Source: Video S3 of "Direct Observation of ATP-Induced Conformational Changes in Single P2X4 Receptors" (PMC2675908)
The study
The authors purify rat P2X4 receptors, ATP-gated cation channels, from overexpressing human 1321N1 astrocytoma cells. They image single receptors by fast-scanning atomic force microscopy and test the function of receptors reconstituted in an artificial lipid membrane, with and without calcium.

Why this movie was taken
It is part of the functional test of dye permeability, here without calcium. There are no cells in view. A 500 µm hole in a plastic plate holds buffer with fluo-3 and purified DNA; lipid (PC/PS) covers the hole and receptor-containing proteoliposomes were supplied to its top surface. The outside buffer contains 20 µM ethidium bromide and no added calcium. ATP (final 100 µM) is added on top. Red is ethidium fluorescence, which reports ethidium bound to DNA. Single panel, confocal microscope, 5× objective. The printed clock runs from 0 to about 406 s (83 frames, about 5 s apart). ATP is probably added at 0 s, but this is not stated for this movie. No scale bar is in the frames.

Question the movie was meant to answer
Without calcium, does red fluorescence change after ATP is added, and if so, when and where?

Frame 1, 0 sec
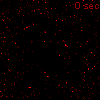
The system is a cell-free test of whether P2X4 can open a path wide enough for a dye. P2X4 is a trimer. In cells, ATP binding between its subunits opens a central pore that passes Na⁺, K⁺ and Ca²⁺, and long ATP exposure has been reported to let larger organic cations through as well. Whether the receptor does this alone or needs partner proteins is hard to settle in a cell. Here purified receptors, delivered in proteoliposomes, should sit in a PC/PS membrane over a hole holding DNA. Ethidium, a cation larger than the usual permeant ions, waits outside and brightens strongly once it intercalates into DNA, so a rise over the hole would report dye that has crossed the membrane. Leaving out added calcium asks whether the receptor's permeability depends on that ion.

At 0 s little or no ethidium appears to be bound to DNA: the field holds only scattered specks, with no continuous glow. They are sparser across the central region, probably the hole, than around it, perhaps because free ethidium in the outer buffer fluoresces weakly; many may be detector noise. The membrane therefore seems intact and largely closed to ethidium, but a dark centre alone cannot show that receptors are inserted or functional.

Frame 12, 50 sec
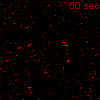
Ethidium has begun to reach the DNA in the hole, though so far weakly. At 0 to 1 s only about 3% of the central area shows signal; by 15 s this is nearly 9%, and by 50 s about 18%, a five-fold rise. The darker zone around it stays near 5 to 7% and the outer field near 15%, so this is not a general rise in background. It fits dye slowly crossing the membrane.

P2X channels gate within milliseconds of binding ATP. The gain starts within the first 10 to 20 s but builds gradually, which probably reflects slow ethidium passage and accumulation of DNA-bound dye; gradual pore widening is also possible. In the same study's calcium movie, fluo-3 brightened within 5 s of ATP, so mixing need not take long. A membrane leak here would look similar.

Several bright spots have stayed in place since 0 s, so not every speck is detector noise; they are perhaps lipid or proteoliposome aggregates holding dye. Other compact spots appear on the margin of the hole from about 25 to 30 s, so dye is also collecting at fixed sites there.

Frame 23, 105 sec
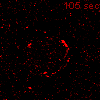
Ethidium-bound DNA is building up along the edge of the hole and, more weakly, across its interior. Separate spots at several points on the margin strengthen by 75 s, and fainter stretches then link those on one side, so that by 105 s a broken arc traces much of that side and the adjoining margin; its upper stretch has more than doubled in signal since 50 s. The interior gains about 60% over the same interval. The outer field does not brighten, so a general rise in background is unlikely.

Dye is probably retained best at the rim. Planar membranes usually meet their support through a thicker lipid border, where proteoliposomes could collect; DNA could also stick to the plastic. Because the interior rises at the same time, the rim need not be the main point of entry. Leakage along the lipid–plastic seam, or ethidium held in border lipid, could still give the arc, so this does not yet show passage through P2X4.

Some lasting spots I called possible aggregates lie on this rim, so they were probably early sites of the same accumulation; others lie outside it and do not grow.

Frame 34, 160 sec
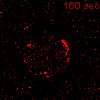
Ethidium-bound DNA is building up across the hole as well as at its edge. Between 105 and 160 s the interior signal rises steadily by more than half, until faint specks fill a rough disc set off by the darker zone around it. The outer field again does not brighten, so dye is probably collecting within the hole.

The interior shows no front spreading inward from the bright arc, and specks also fill the side opposite it. That fits ethidium crossing much of the membrane, perhaps through scattered P2X4 pores, better than entry only at the rim. Still, free ethidium could diffuse across a hole this size in roughly a minute, so a rim leak remains possible.

The arc keeps gaining too. Its brightest stretch strengthens only a little, but more than half of it is at the display ceiling, which hides further gain. Its fainter lower part flickers from frame to frame yet grows by about a third, so binding there has not reached a limit. The slow, weak rise does not by itself show that ATP or P2X4 caused it.

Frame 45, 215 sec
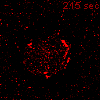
Ethidium is still entering the hole and binding DNA there. Between 160 and 215 s the interior signal grows by about half, the fastest gain so far, while the surrounding buffer does not brighten. Unfilled DNA sites probably keep trapping dye, which maintains the inward gradient.

If P2X4 carries this dye, some of its path must stay open for minutes. In cells, P2X4 currents decline partly during continuous ATP, so a slower-closing state, or a small fraction of receptors that remain open, would be needed. In oocytes, rat P2X4 has also been reported to develop a second, dye-permeable current over several minutes [PMC3834609]. A steady membrane leak would need neither. Either way, entry continues without added calcium, although trace calcium may remain.

The lower part of the arc is more continuous from about 185 s and again gains about a third, while the brightest stretch is largely at its display ceiling. A new spot also strengthens just outside the upper rim, so dye is collecting on some material beyond the lit disc as well.

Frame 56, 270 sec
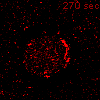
Ethidium continues to bind DNA throughout the hole. From 215 to 270 s the interior gains about a fifth; the flicker hides this from one frame to the next, but it shows over the whole interval. The outer buffer stays unchanged and the darker zone persists, so the bound dye remains confined to the hole and its margin.

The distribution bears on the route of entry. My one-minute estimate for diffusion from the rim applied to free dye; repeated capture by DNA would slow it, so a leak only at the bright arc should leave a longer-lasting inward gradient. None is evident: away from the arc and fixed spots, the middle is if anything brighter than the margin. That favours entry across much of the membrane, through P2X4 or diffuse lipid leak, unless DNA is too sparse to hold dye back or the solution is simply deeper at the centre.

The arc's lower segment strengthens a little more, although its lower end still breaks up and rejoins, so that material is not yet at equilibrium with nearby dye. The brightest stretch is at the display ceiling. The spot outside the upper rim also keeps growing.

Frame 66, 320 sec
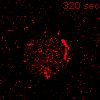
Ethidium is still accumulating in the hole. From 270 to 320 s the interior signal rises by about another fifth, close to its average rate since 50 s, although frame-to-frame flicker masks it in any short comparison. The outer buffer remains unchanged, so entry has outlasted five minutes without added calcium.

A continued rise means that free DNA sites remain and that dye inside has not yet balanced with the buffer outside. Whatever carries the dye has not closed completely, whether that is a long-lasting P2X4 state or a leak. No sudden flood of signal suggests gross membrane rupture.

Most interior specks change place in every frame, but a few sites within the hole brighten again and again at the same position, near the middle, toward the arc and just above the lower margin; the dense patch at 320 s includes the last of these. DNA or lipid there is probably fixed rather than freely diffusing. The arc also holds its position and bent outline while its lower segment and the spot outside the upper rim strengthen, as expected for material fixed at the rim, such as border lipid or adsorbed DNA.

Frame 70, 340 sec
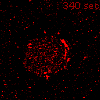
Ethidium-bound DNA stays confined to the hole, with no net gain that clearly exceeds the flicker. From 320 to 340 s most interior specks rearrange between frames at about the same density, and the surrounding buffer does not brighten. Twenty seconds is too short to tell a pause from entry at the earlier rate, which would add only about 6%. Nothing suggests that the membrane has ruptured or that bound dye is being lost in bulk.

The clearest stable signal remains at the rim. The main arc holds its place, while its fainter continuation around the lower margin joins into a line at 330 s and breaks up again by 340 s, as expected for sparse dye near the detection limit.

Small bright sites at the bottom and upper-left margins persist in every frame. Their fixed positions suggest dye held by adsorbed DNA or border lipid at several points around the rim; they do not identify where dye entered.

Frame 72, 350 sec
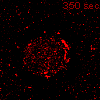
The ethidium-bound DNA in the hole shows no resolvable net change over these 10 s. From 340 to 350 s most interior specks only rearrange at about the same density, the surrounding buffer does not brighten, and the arc and the bright sites at the bottom and upper-left margins stay in place. The short strand near the lower end of the arc at 350 s is not there at 345 s, so it is not evidence of new entry.

The same dye molecules need not stay bound. In solution studies, ethidium usually leaves DNA in well under a second, so dye here is probably unbinding and rebinding, and the bound total follows the free dye in the hole. The interior is about 30% brighter than at 270 s, so free dye in the hole has probably risen over that time and had not then balanced with the outside. Whether P2X4 pores are open at this moment cannot be read from so short an interval.

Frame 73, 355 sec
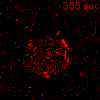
The amount of ethidium bound to DNA in the hole shows no resolvable change over these 5 s. Specks across the interior rearrange at similar density, as expected if few photons are detected at each point, and the surrounding buffer does not brighten. The main arc and the bright sites at the bottom and upper-left margins persist. The short strand near the arc's lower end at 350 s is gone, replaced by a small patch closer to the rim, so neither shows new entry.

One bright spot just outside the upper rim also persists, within the dark zone around the hole. That zone is perhaps thick border lipid or plastic that leaves little room for dye-containing buffer. The spot built up from about 180 s, whereas spots well beyond the hole have been constant since the start. Steady outer dye alone therefore does not readily explain it: it may be a lipid or proteoliposome aggregate that takes up dye slowly, or DNA caught in the border and fed from the hole. Rim signal of this kind does not show which route the dye took.

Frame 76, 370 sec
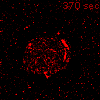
The hole keeps its ethidium-bound DNA at about the same level, with no net gain or loss beyond flicker from 355 to 370 s. Specks rearrange across the interior in each frame, and the short curved strings at 370 s have no matching precursors, so they are probably chance alignments rather than DNA strands or dye paths. The outer buffer does not brighten, so bound dye remains confined to the hole.

The arc and the upper-left and bottom sites persist. The two bottom spots join at 370 s, but only in that frame. A small patch on the rim opposite the arc shows at 360 s, is weaker at 365 s and returns at 370 s; it may be another weak site of dye held by adsorbed DNA or border lipid.

A 5× objective collects from a thick slice, so the even disc cannot show whether dye is still concentrated just beneath the membrane or has mixed deeper. Slow redistribution with depth could therefore continue unseen, whether or not P2X4 pores remain open.

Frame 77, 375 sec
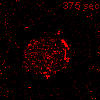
The hole holds about the same amount of ethidium-bound DNA as at 370 s. Most interior specks rearrange at similar density while the surrounding buffer does not brighten, so there is no resolvable net entry or loss over 5 s. The curved strings seen at 370 s are gone, which supports reading them as chance alignments, and the two bottom spots have separated again. The main arc, the upper-left site, the weak patch opposite the arc and the spot outside the upper rim all persist, so their dye is still probably held by fixed material.

If P2X4 carries the dye, its agonist must last through the minutes of accumulation seen so far. Loss of ATP is unlikely to be limiting: cells carry surface enzymes that break down ATP, but purified receptors in lipid should largely lack them, and low calcium leaves more ATP in the free form. Receptor desensitization would more probably set how fast dye enters, but this interval cannot show whether it has occurred.

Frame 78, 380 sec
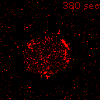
The hole keeps its ethidium-bound DNA at about the same level, with no resolvable net entry or loss over these 5 s. Interior specks rearrange at similar density and the surrounding buffer does not brighten. The short branches beside the upper-left site at 380 s are new in this frame, so they cannot be counted as growth, and the weak patch opposite the arc has faded again.

The arc, the upper-left and bottom sites and the spot outside the upper rim hold their positions, as do a few small spots well beyond the hole. Those distant spots are probably dye in lipid or proteoliposome debris on the plastic, which needs no passage through P2X4. PS is negatively charged, and without added calcium to screen it, such lipid could attract cationic ethidium. Dye in lipid usually glows less than dye in DNA, however, so adsorbed DNA remains possible for the brightest arc.

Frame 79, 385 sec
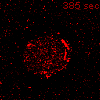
The hole still holds about the same amount of ethidium-bound DNA, with no net entry or loss that exceeds the flicker over these 5 s. Interior specks rearrange at similar density, and the surrounding buffer does not brighten. DNA is far too large to pass even a dilated P2X4 pore, so this confinement fits a membrane that is permeable to dye at most. A small tear could go unnoticed, though, because long DNA diffuses slowly and would be diluted outside.

At the upper-left site the compact core remains, but the branch below it at 380 s has broken up, which supports not counting those branches as growth. The lower segment of the arc looks more continuous, and specks line the adjoining lower margin; both have come and gone before, so neither shows new binding. The bottom sites, the spot outside the upper rim and some distant spots hold their positions, as expected for dye held on fixed material.

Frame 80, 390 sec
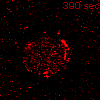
The hole holds about the same amount of ethidium-bound DNA, with no net entry or loss beyond flicker over these 5 s. Interior specks rearrange at similar density and the surrounding buffer does not brighten. The line of specks along the margin below the arc has broken up, and a short strand on the opposite lower margin is new in this frame, so neither counts as a change in binding.

The arc, the upper-left core and the bottom sites persist, as does the spot outside the upper rim. A second spot, farther along that rim, looks brighter at 390 s than at 385 s but has flickered at the same place since the start without lasting growth, so it is probably dye on fixed debris. In both frames the arc's lower segment runs slightly inside the outermost specks on that side. That segment is therefore perhaps held at the inner edge of border lipid, or by DNA gathered there, rather than directly on the plastic wall. Dye held there could have come through P2X4 or through a lipid leak, so its position does not settle the route.

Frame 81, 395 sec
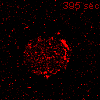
The hole keeps about the same amount of ethidium-bound DNA, with no net entry or loss beyond flicker over these 5 s. Interior specks rearrange at similar density and the surrounding buffer does not brighten. The arc's upper segment looks slightly longer and its lower segment thinner and more beaded, but both have varied this way before. The upper-left core, the bottom sites and the main spot outside the upper rim persist.

The level reached bears on how far dye has come to balance. The interior now averages about seven times the outer buffer on the display. Ethidium glows roughly twenty-fold more when bound to DNA, so if the outer specks are free dye at 20 µM, the bound dye in the hole may amount to only several micromolar. This is a rough guess, because the display cuts off the weakest signal. If DNA is plentiful, that would leave many sites empty and entry unfinished; if DNA is sparse, near-balance or filled sites remain possible. Its concentration is not given.

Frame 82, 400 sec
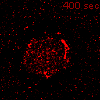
The hole holds about the same amount of ethidium-bound DNA, with no net entry or loss beyond flicker over these 5 s. Interior specks rearrange at similar density and the surrounding buffer does not brighten. The arc's lower segment, thin and beaded at 395 s, is now smoother and nearly continuous with the upper one. Because it has joined and broken before, this supports dye fixed at the rim and sampled near the detection limit, not new binding. The upper-left core, the two bottom sites and the spot outside the upper rim persist.

Charge also bears on the route. Each ethidium ion carries one positive charge, so if the chamber is otherwise sealed, entry sustained over minutes would need cations to leave or anions to follow. Open P2X4 could pass Na⁺ or K⁺ outward, and a lipid leak could also balance charge. Pore closure would therefore slow both dye and counter-ions, but 5 s is too short to show whether that has happened.

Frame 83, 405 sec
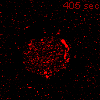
The hole ends this stretch with about the same amount of ethidium-bound DNA, with no net entry or loss beyond flicker over these 5 s. Interior specks rearrange at similar density and the surrounding buffer does not brighten. The arc's lower segment has parted from the upper one again, which supports reading their join at 400 s as sampling near the detection limit. The upper-left core, the bottom sites, the spot outside the upper rim and two distant spots persist; a bright speck on the upper margin is new in this frame and does not count.

Over the whole movie, bound ethidium rises only in and around the hole. The interior gains from the first 10 to 20 s and climbs almost in a straight line to about 320 to 340 s. From 320 to 405 s it gains only about 15% more, roughly half the earlier rate, so entry has probably slowed but not stopped. Added calcium is therefore not needed for dye entry. Attributing that entry to ATP-opened P2X4 would require matched membranes without ATP or without receptor, which this movie lacks.

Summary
P2X4 is a trimeric ATP-gated cation channel, and this cell-free test asks whether purified receptors can let ethidium through a lipid membrane. Dye that crosses should brighten by intercalating into DNA in the hole. At 0 s the hole shows no continuous glow. Its interior begins to gain within 10–20 s and is about five-fold above the start by 50 s. Rim spots appear from 25–30 s, strengthen by 75 s and form a broken arc by 105 s. The interior keeps rising almost in a straight line, filling a clear disc by 140–160 s, and is about 20% brighter at 270 s than at 215 s and about 20% brighter again at 320 s. From 320 to 405 s it gains about 15% more, roughly half the earlier rate, so there is no true plateau. Gains over 5–20 s are hidden by flicker. The outer buffer never brightens, so bound dye stays confined to the hole and its margin. The late slowing could reflect receptor desensitization, DNA filling, approaching dye balance or bleaching, which bound signal cannot separate.

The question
Yes: without added calcium, ethidium fluorescence rises in the hole, from the first 10–20 s to the end of the movie. It rises at fixed sites on the rim and across the interior together; comparing 0, 105, 215 and 355 s shows it best. The movie answers when and where clearly. It answers only partly whether ATP opened P2X4, because ATP timing is not stated and no pre-ATP baseline, ATP-free or receptor-free membrane is shown. In the study's calcium movie, on another membrane, fluo-3 brightened within 5 s of ATP and kept rising for minutes; here the dye gain is gradual from the start. A lipid leak remains possible. Trace calcium is not excluded, so the result is entry without added calcium, not proven calcium independence.

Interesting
1. Some rim material probably held dye from the start: specks in the first seconds coincide with the later upper arc and with the lower of the two bottom sites. These sites then grew, as did a spot outside the upper rim from about 180 s and a few fixed sites inside the hole, while distant spots stayed constant, which argues against detector drift. Confidence is moderate to high that they are fixed, low as to what they are. A lipid stain, DNase or a DNA-free hole would distinguish border lipid from adsorbed DNA.

2. Dye probably entered across much of the membrane. The interior rose as early as the rim, no front spread from the arc, and the middle ended brighter than the margin. Confidence is moderate, because the 5× objective blurs depth, the solution may be deeper at the centre, and sparse DNA would let dye mix quickly. Depth-resolved imaging, compared with a deliberate rim leak, would test this.

3. Dye gain continued for more than five minutes, longer than typical P2X4 currents stay near their peak. A small persistently open fraction, the slow dye-permeable state reported for rat P2X4 in oocytes [PMC3834609], or a leak could explain this. Other recordings found little large-cation permeability in rat P2X4 unless ivermectin was present [PMC5533465]. Confidence is low. Washing out ATP midway, or adding ivermectin, which slows P2X4 desensitization and closing, should change the rate only if receptors carry the dye.

